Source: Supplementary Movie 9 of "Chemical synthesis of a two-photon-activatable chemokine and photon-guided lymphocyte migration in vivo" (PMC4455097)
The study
The authors made human CCL5, a chemokine for T cells, with light-removable NDBF groups on two serines (hCCL5). The caged form is inactive until uncaged. They use a focused 720 nm two-photon laser to release active CCL5 at a chosen point and film how single T cells respond.

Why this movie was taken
It is one of several single-cell examples from an in vitro assay in which the uncaging point is placed beside a T cell, about midway between its front and back. A mouse CD8+ T cell, activated in vitro, is on an ICAM-2-coated dish in medium containing hCCL5. The assay used untreated cells and cells given the PI3K inhibitor wortmannin; the caption does not say which this is. Single greyscale panel. The red cross is the current laser focus; the red dots appear to be its earlier positions, as in related movies. The printed clock runs from 0:00:00 to 0:08:27 (apparently h:min:s), about 2.7 s per frame. Scale bar 10 µm.

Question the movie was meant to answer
How do the cell's shape, protrusions and direction of movement behave over time relative to the point where CCL5 is uncaged?

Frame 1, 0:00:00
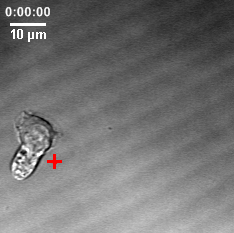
This activated CD8+ T cell is already polarised for crawling, before any response to CCL5 could have developed. Its broad, thin front spreads on the ICAM-2 coat with small ruffled projections, while its narrower, thick and refractile rear looks like a uropod, packed with granular organelles; the rounded body between them is probably the nucleus. The whole cell is about 20 µm long. One still cannot prove direction, but this shape predicts movement away from the uropod.

In migrating T cells generally, Rac-driven actin polymerisation pushes the front, LFA-1 grips ICAM-2, and RhoA–myosin II contraction squeezes the rear forward. CCL5 acts through Gi-coupled receptors, mainly CCR5 on such cells, and can bias where actin assembles. PI3K may help stabilise that bias, hence the wortmannin arm, although this cell's treatment is unknown.

The laser focus lies a few micrometres off the cell's flank, level with the rear half, so freed CCL5 should diffuse to that side most strongly. The test is whether the existing front turns, or a new front forms from the flank while the old one collapses. A small pointed protrusion already juts from the front part on that same side, so it cannot be counted as a response.

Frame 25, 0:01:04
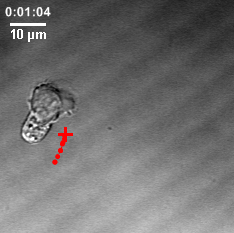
The T cell crawls persistently, front first, confirming the predicted polarity. Nucleus and uropod both advance about 10 µm in 64 s, fast but normal for an activated T cell on an integrin ligand. Their similar travel suggests that actin-driven extension and myosin-driven rear retraction stay coupled.

The front keeps testing directions. It is smooth at first, then becomes ruffled and puts out spikes on both flanks by about 0:53. In the last 10 s the spike away from the laser shrinks, while the thin sheet on the laser side widens into a lobe a few micrometres beyond the cell body. The nucleus shifts toward that lobe as the uropod swings the other way, so the body leans into a possible turn.

CCL5 receptors may be locally raising Rac-driven actin assembly on that flank. But the lobe grows from the existing front, not from the flank nearest the laser, and protrusions were already alternating. Spontaneous exploration remains possible until the cell commits. The uropod persists, so polarity has not reversed.

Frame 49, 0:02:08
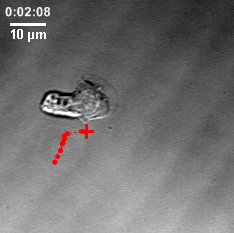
The T cell commits to the laser-side lobe and turns without dismantling its polarity. The lobe becomes the leading edge while the old front narrows, and by 1:36 the body axis has swung about 60–70° toward the uncaging side. The uropod follows behind, still compact and full of granules, so the cell steers from its existing front and does not build a new one from its flank. Actin assembly probably shifted along the front while RhoA–myosin kept the rear contractile.

The turn then stalls. From 1:36 the cell crawls nearly straight at about 9 µm/min, past the focus rather than into it. By 2:08 the thin lamella fans forward and away from the laser, with only a small spike on the near flank.

This fits a CCL5 bias on front protrusions, although one partial turn could still be spontaneous. The focus moved forward beside the nucleus only after 2:03, so it has been there for only a few seconds, offering a fresh test: does the front bend that way again?

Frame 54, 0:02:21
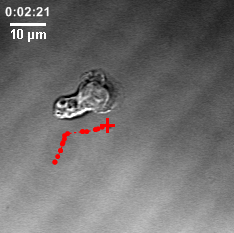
The T cell fails this fresh test so far: its front leans away from the uncaged CCL5. The small spike on the laser-side flank retracts by about 2:13, while the opposite side of the front thickens into a ruffled lobe that reaches about 1–2 µm farther out. The nucleus moves toward that lobe, and the uropod-to-nucleus axis tilts roughly 20° away from the focus, even though the focus has kept pace and now lies only a few micrometres from the front's near edge.

The uropod slides forward nearly 4 µm in 13 s, more than the nucleus, so the cell shortens. Myosin-driven contraction probably exceeds forward extension here, as a front reorganises before choosing a direction.

CCL5 does not override the front's own actin dynamics within this time. Only about 16 s have passed since the focus moved forward, so a delayed response remains possible; receptor desensitisation or PI3K inhibition could also contribute. A thin sheet still persists on the near side, so the turn away is not yet a commitment.

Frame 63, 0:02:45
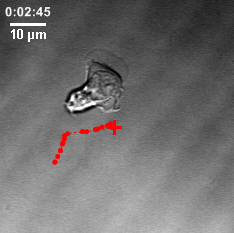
The T cell moves further away from the uncaged CCL5, but its front now splits between two competing protrusions. On the far side, the thick ruffles smooth into an arc by 2:29. From about 2:35 a broad, very thin lamella spreads from there, reaching roughly 3–4 µm beyond the thicker body, as expected when branched actin drives a flat sheet over ICAM-2. The nucleus follows it about 4 µm in 24 s, the uropod about 3 µm, and the nucleus ends up about 3 µm farther from the focus.

The near side is not silent. Small fingers point toward the focus at 2:35–2:40, then give way to a compact lobe by 2:45, while spikes between the two protrusions shrink. CCL5 may be sustaining actin assembly there, but this lobe grows where a thin sheet already persisted and does not steer the body.

A delayed turn now looks less likely, about 40 s after the focus moved forward, although the surviving near lobe leaves the competition unresolved.

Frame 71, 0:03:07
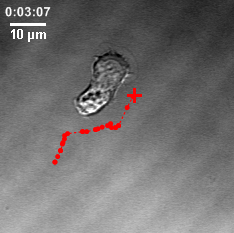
The T cell resolves the competition: the far lamella wins and the lobe nearest the uncaged CCL5 collapses. That lobe thins to a remnant by 2:59 and is gone by 3:04, although the focus had come within about 3–4 µm of it. This weakens my earlier suggestion that CCL5 was sustaining actin assembly there.

The nucleus follows the winning front about 4 µm, and the uropod swings in behind, so the body axis rotates roughly 20–25° away from the focus and the cell straightens. The near lobe's remains merge with the broadening, granular rear, probably because myosin contraction and membrane tension suppress protrusions outside the dominant front.

The front still explores. From about 2:56 it puts out small ruffles and a spike on its laser-side shoulder, and the spike persists at 3:07 beneath a thin lamella. This could be an early response or ordinary probing. The focus reached the front half's flank only around 3:04, so this new test has barely begun.

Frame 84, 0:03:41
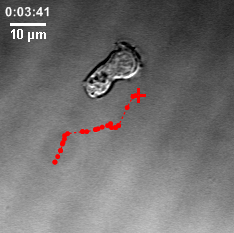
The T cell now steers back toward the uncaging side, but only partway. Between 3:12 and 3:23 the thin lamella shifts onto the laser-side shoulder, where the spike I left open is absorbed into a broad, rounded bulge. The nucleus moves into this bulge while the uropod trails, so the cell bends at its waist. The uropod then follows, and by 3:41 the body axis has turned about 20°. Nucleus and uropod each travel about 5 µm, so polarity again survives the turn.

The turn begins within about 20 s of the focus reaching this flank, quick enough for Gi-coupled receptor signalling to bias actin assembly. Yet after 3:23 the flank facing the focus becomes smooth, while ruffles and spikes concentrate on the front, which points past the focus. The nucleus stays about 10 µm from it. CCL5 may therefore be nudging an existing front, but the cell's earlier wandering makes a spontaneous swing equally plausible.

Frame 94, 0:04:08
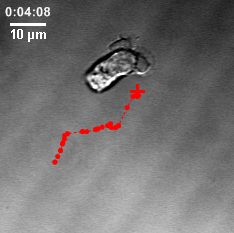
The T cell stalls and reopens the contest at its front, splitting it into two thin protrusions while the body stops advancing. The far-side ruffles lift away from the body by 3:49 and become a rounded lamella. From 3:55 a fine projection grows from the laser-side corner of the front, with a faint sheet beside it by 4:00, and by 4:08 a ruffled lobe stands there about 3–4 µm beyond the body.

The nucleus makes no headway and even slips back about 1 µm, while the uropod creeps forward 1–2 µm. The waist fills in and the cell body becomes shorter and more sausage-shaped. Actin assembly therefore continues at the edge without moving the body, probably because the two protrusions pull apart or grip ICAM-2 poorly while myosin contracts the rear.

The near lobe, about 5 µm from an almost stationary focus, fits a CCL5 bias. But the far lamella appeared first, and an earlier near lobe collapsed, so only the body following it would count as steering.

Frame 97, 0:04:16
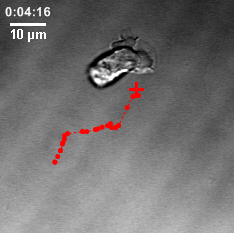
The T cell begins to favour the laser-side protrusion, though its body has barely followed. The near lobe widens and extends about 1 µm further, and a faint thin sheet now arcs around it toward the far protrusion, as expected if branched actin is spreading the edge over ICAM-2. By 4:16 the sharp boundary between lobe and cell body has softened, so cytoplasm is probably starting to fill the lobe. The far lamella persists, but its rounded edge flattens into ruffles and short spikes without advancing much, a sign that it may be losing support.

The uropod moves forward about 1 µm while the nucleus shifts little, so the cell shortens again: rear contraction continues before the front has fully committed.

The growing lobe, only about 4 µm from the focus, strengthens the case for a CCL5 bias. Yet it extends past the focus more than into it, and eight seconds is too short to call this steering.

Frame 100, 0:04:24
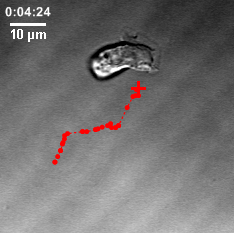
The T cell commits to the laser-side lobe, and this time its body follows. Granular cytoplasm fills the lobe by 4:21, the boundary behind it disappears, and lobe and cell body become one bent column. The far protrusion shrinks to a faint, ruffled remnant, so the front contest is nearly settled.

The uropod swings about 2 µm forward and away from the focus, turning the body axis roughly 10–15° toward the uncaging side. Myosin contraction at the rear is probably pushing cytoplasm into the lobe, while actin assembly carries its thin leading sheet about another 1 µm forward.

This meets my condition for steering: the body, not just the edge, has turned, reversing the outcome of the earlier contest. It fits a CCL5 bias among competing protrusions. However, the lobe still points past the focus, its near flank stays about 4–5 µm away, and one spontaneous choice between two protrusions could look the same.

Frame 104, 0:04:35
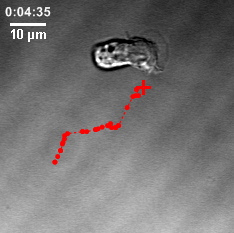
The T cell consolidates a single broad front, and its rear swings into line behind it. The uropod moves about 3 µm away from the uncaging side but only about 1 µm forward. The bend at the waist opens, and the body axis rotates roughly another 15° toward that side. Most of this realignment therefore comes from the rear, probably as myosin contraction pulls it in behind the newly anchored front.

A very thin lamella fans ahead, its edge advancing about 2 µm in 11 s, while the thick body gains only about 1 µm. Branched actin is probably extending this sheet before cytoplasm follows. The old far protrusion shrinks to a spike, and the lamella that started around the winning lobe now spans the whole front, with the lobe as its ruffled near corner.

Small ruffles there, about 4 µm from the focus, could reflect CCL5 signalling, but the main lamella points past it: the cell has reoriented without homing in.

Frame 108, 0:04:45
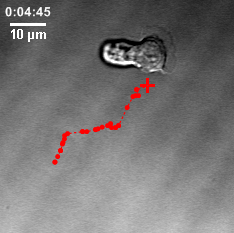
The T cell now moves forward as one unit along its new axis, without turning further toward the uncaged CCL5. The thick front edge leads by about 0.7 µm in the first 2-3 s. The rear hardly moves at first, then speeds up, so by 0:04:45 both ends have advanced about 2-2.5 µm, roughly 13 µm/min. This order fits actin-driven extension and grip on ICAM-2 followed by myosin-driven retraction.

A waist sharpens between a rounded front and a narrower, sausage-like rear, while the largest dark organelle moves toward the waist faster than the rear advances. Rear contraction is probably squeezing contents forward, although a change in cell shape could also shift the organelle.

The lamella keeps its lead of about 3 µm and spreads round the far shoulder, where the old spike is lost. The near-corner ruffles shrink to a narrow fringe ending in one short spike, even with the focus about 4 µm away. Actin-rich protrusion is therefore not visibly building up on the CCL5-facing side: this is persistence, not renewed steering.

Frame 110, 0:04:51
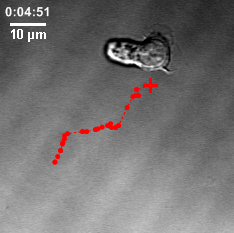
The T cell keeps crawling as one unit, but the most active part of its front now shifts toward the shoulder away from the uncaged CCL5. Front and rear of the thick body each advance about 1.2-1.3 µm in 6 s, holding the earlier 13 µm/min, so extension and rear retraction stay coupled.

On the far shoulder, dark ruffles thicken beneath the lamella, whose edge creeps about 0.5 µm outward. Branched actin is probably folding the membrane there faster than it can adhere to ICAM-2. At the near corner, the short spike lengthens and sharpens. It points forward past the focus, and the flank behind it draws in by about 0.5 µm, so part of its prominence may come from retraction around it.

The focus keeps pace, about 4 µm from that flank, yet the body axis hardly turns. The spike could be a weak CCL5 response or ordinary probing, but it is not steering the cell.

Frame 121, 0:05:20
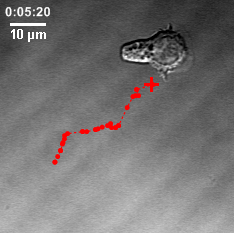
The T cell keeps crawling forward while the balance of its front shifts back toward the laser side, but its body does not turn that way. The rear advances 4–5 µm in 29 s (about 9–10 µm/min, slower than before) and the nucleus about 3 µm, so the cell shortens slightly.

On the far shoulder, the ruffled lobe bulges out until about 5:04, then collapses to a spike that shortens by 5:20. On the near side, the old spike broadens by 5:01 into a low, ruffled sheet with fingers. These shorten and re-form within about 2 µm of the same spot on the dish, so the nucleus slides past them and they end up on its flank. They may be held there by adhesion to ICAM-2, by actin renewed near the focus, or both. By 5:20 a rounded lamella spreads from the near front corner, while the narrowing rear squeezes organelles up to the waist.

This is the most sustained laser-side activity for some time, with finger tips about 4 µm from the focus, so a CCL5 bias is plausible. But the body axis tilts roughly 10° away, the nucleus drifts about 1 µm outward, and the nearly stationary focus now sits beside the waist. Actin responds at the edge, perhaps, without steering.

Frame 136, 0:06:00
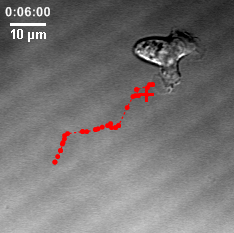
The T cell builds its strongest protrusion yet toward the uncaging side, almost at right angles to its axis, while its original front keeps working. The near-side fingers, which the nucleus has moved past, merge into one pointed projection about 6 µm long by 5:33. A faint sheet appears beside it, and by 5:47 it has become a rounded lobe on a narrow neck. By 6:00 the neck is wide and granular, and a thin sheet spreads from the lobe's focus-facing edge. Branched actin probably broadened an initial bundled spike, then rear contraction pushed cytoplasm in.

The rear advances about 3.5 µm while the nuclear region moves much less, so the cell shortens and its rounded front body deforms between two arms. The far arm extends too, carrying dark ruffles.

The lobe formed while the focus was nearly stationary, making this the best evidence so far for a local CCL5 response. It is not a front born on a quiet flank, however: it revives a protrusion that began at the front's near corner and was left beside the nucleus as the body advanced. It also passes in front of the focus, the rear has not realigned, and the contest remains open.

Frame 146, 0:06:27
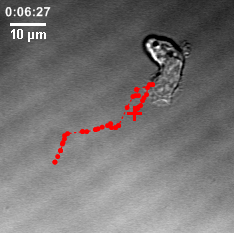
The T cell resolves the contest in favour of the uncaging side, its clearest turn so far. The lobe first spreads a rounded lamella toward the focus by 6:05. From 6:13 its neck widens and fills with granular cytoplasm, becoming as broad as the body by 6:27, with the tip about 4 µm further out. The original front rounds into a knob and shrinks to a wrinkled remnant, so leading-edge activity now lies roughly at right angles to the old axis.

A smooth rounded region, probably the nucleus, moves into the bend. The compact, refractile rear advances about 3 µm and begins to swing round, so polarity again survives. Rear myosin contraction is probably driving contents into the arm best supported by actin, while tension helps the losing arm collapse.

This strongly fits local CCL5 signalling, because a side protrusion replaced a working front. Still, by 6:27 the tip points alongside the focus, which has been moved ahead and lies about 6 µm from the near edge, and a spontaneous turn is not excluded.

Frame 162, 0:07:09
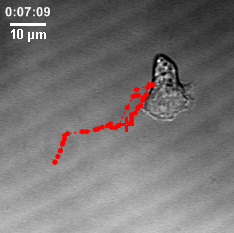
The T cell completes its turn toward the uncaging side, and its rear falls in behind the new front. The uropod first swings sideways about 3 µm by 6:40, opening the bend, then advances about 5 µm by 7:09. Its axis rotates by roughly 50°, and the last remnant of the old front disappears. This is steering with polarity intact: myosin contraction probably pulls the granule-filled rear into line with the new adhesions.

The front advances quickly until about 6:48, then mainly widens from roughly 7 to 12 µm, becoming a fan with a thin ruffled rim, while the rear keeps coming and the cell shortens. Branched actin is probably spreading across the whole front, as rear contraction pushes contents into it.

The fan's near corner now reaches toward the focus, still about 6 µm away, but fine spikes and a faint sheet also grow on the far shoulder. The body axis points past the focus, so the local CCL5 source remains a plausible trigger for the turn without guiding the cell directly to it.

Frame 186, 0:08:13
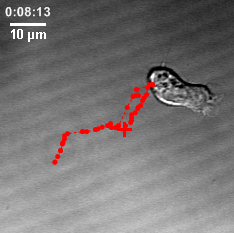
The T cell reverses its last turn and crawls away from the uncaged CCL5. By 7:31 the far-shoulder lamella, which I treated as secondary, has grown into an arm that widens and carries ruffles at its tip. The near corner holds about 6 µm from the almost stationary focus until 7:52, stretching the cell into a triangle. It then collapses, leaving a smooth, refractile flank by 8:13, about 14 µm from the focus. The axis has swung about 55°.

The compact, granular rear advances only 3–4 µm and swings in behind, so polarity survives. A thin strand trailing from it from about 7:41 is probably a retraction fibre, still attached where the uropod lay. Branched actin probably stabilised the far arm, while myosin contraction and tension withdrew the near corner.

CCL5 at this distance did not hold the front. A shallow gradient, receptor desensitisation or PI3K inhibition could explain this, but so could spontaneous exploration, which also makes the previous turn weaker evidence of guidance.

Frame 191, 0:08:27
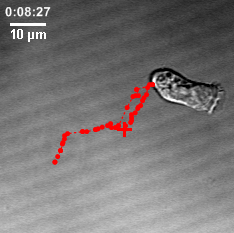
The T cell consolidates its far arm into a single broad front and keeps crawling away from the uncaged CCL5. Thick cytoplasm fills the arm, widening it from about 6 to 8 µm. Scattered ruffles align by 8:24 into a ridge across the front, with a faint thin sheet beyond it. Branched actin is probably pushing along the whole edge, with some membrane folding upward where it is not gripping ICAM-2.

The thick front gains about 2 µm, but the granular rear less than 1 µm, so the cell lengthens: extension leads and myosin-driven retraction lags. The trailing strand shortens to a stub by 8:19 and almost vanishes by 8:24, as a retraction fibre would on release.

The axis hardly turns, with the stationary focus about 14 µm from the nearest flank and over 20 µm from the front. Throughout the movie, this cell kept its front–rear polarity and turned through competing front protrusions. Its axis ends about 90° closer to the flank that always faced the laser than it began, but the last turn was partly undone and the cell never crawled into the source. Local bias is plausible; sustained attraction is not shown.

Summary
This crawling CD8+ T cell keeps one uropod and its front–rear polarity throughout, and steers by choosing between competing front protrusions. In migrating T cells generally, Rac-driven actin builds the front, LFA-1 grips ICAM-2, and myosin contraction brings up the rear; none of these is labelled here. The polarised cell (0:00) advances about 10 µm by 1:04, then turns toward the uncaging side by 1:36. It drifts away from about 2:13, and by 3:07 its near lobe has collapsed although the focus had come within a few micrometres. A partial turn back follows by 3:41. The front then splits at 4:08, the near branch wins by 4:24, and the cell crawls on past the focus. A spike at the front's near corner stays put as the body moves past it, and from 5:33 it grows into a side arm, making a T-shaped cell by 6:00. That arm becomes the front by 6:27, and the rear aligns by 7:09. A far arm partly reverses this turn by 8:13, and the cell leaves along it until 8:27. Net displacement is about 45 µm along a path of about 64 µm.

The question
The movie answers this partly. It shows clearly how shape and direction change: polarity persists, the front repeatedly splits, and the uropod follows whichever protrusion wins. The link to CCL5 is less certain. The focus is kept on the same flank throughout, and the axis turns toward it by about 90° net; from 3:41 to 7:09 successive turns that way add up to about 120°. Yet until 5:33 the cell travels roughly at right angles to the direction of the focus. Only from about 5:47 to 7:02 does it head within about 30–45° of it, and it then leaves at about 150°. The near lobe also collapses by 3:07 with the focus close by. In two companion movies using the same caged CCL5, cells turn until their front faces the focus, within about 1–2.5 min, and keep facing it; this cell does not. Local bias is plausible, but sustained attraction is not shown. The laser was repositioned during filming, no period without uncaging is shown, and the treatment is unknown, so spontaneous turning and PI3K inhibition remain possible.

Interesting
The side arm looks like a new front from the flank (5:33–6:27), but it descends from a corner spike that held its place on the dish from about 4:53 while the nucleus passed. A T cell may thus revive an old front protrusion to turn by 90° without losing polarity. I am confident of the geometry but unsure that CCL5 caused it. An actin or Rac reporter, with laser exposure but no caged CCL5, would test this.

Losing arms collapse as cytoplasm fills the winner (3:07, 4:24, 6:27, 8:13). In neutrophils, membrane tension suppresses secondary fronts (PMC4900667), and a model of amoeboid cells reproduces such contests with a limited actin supply (PMC12088397). The pattern here is clear and its mechanism a guess. Tension probes, or low-dose ROCK or Arp2/3 inhibition, could separate the two.

A thin strand trails the uropod from about 7:41 and almost vanishes by 8:24. It is probably a retraction fibre, suggesting that slow release of rear adhesion limits turning. I am moderately sure it is a fibre, less so of its effect. Imaging membrane and LFA-1 while varying ICAM-2 density would test whether rear release sets turning speed.

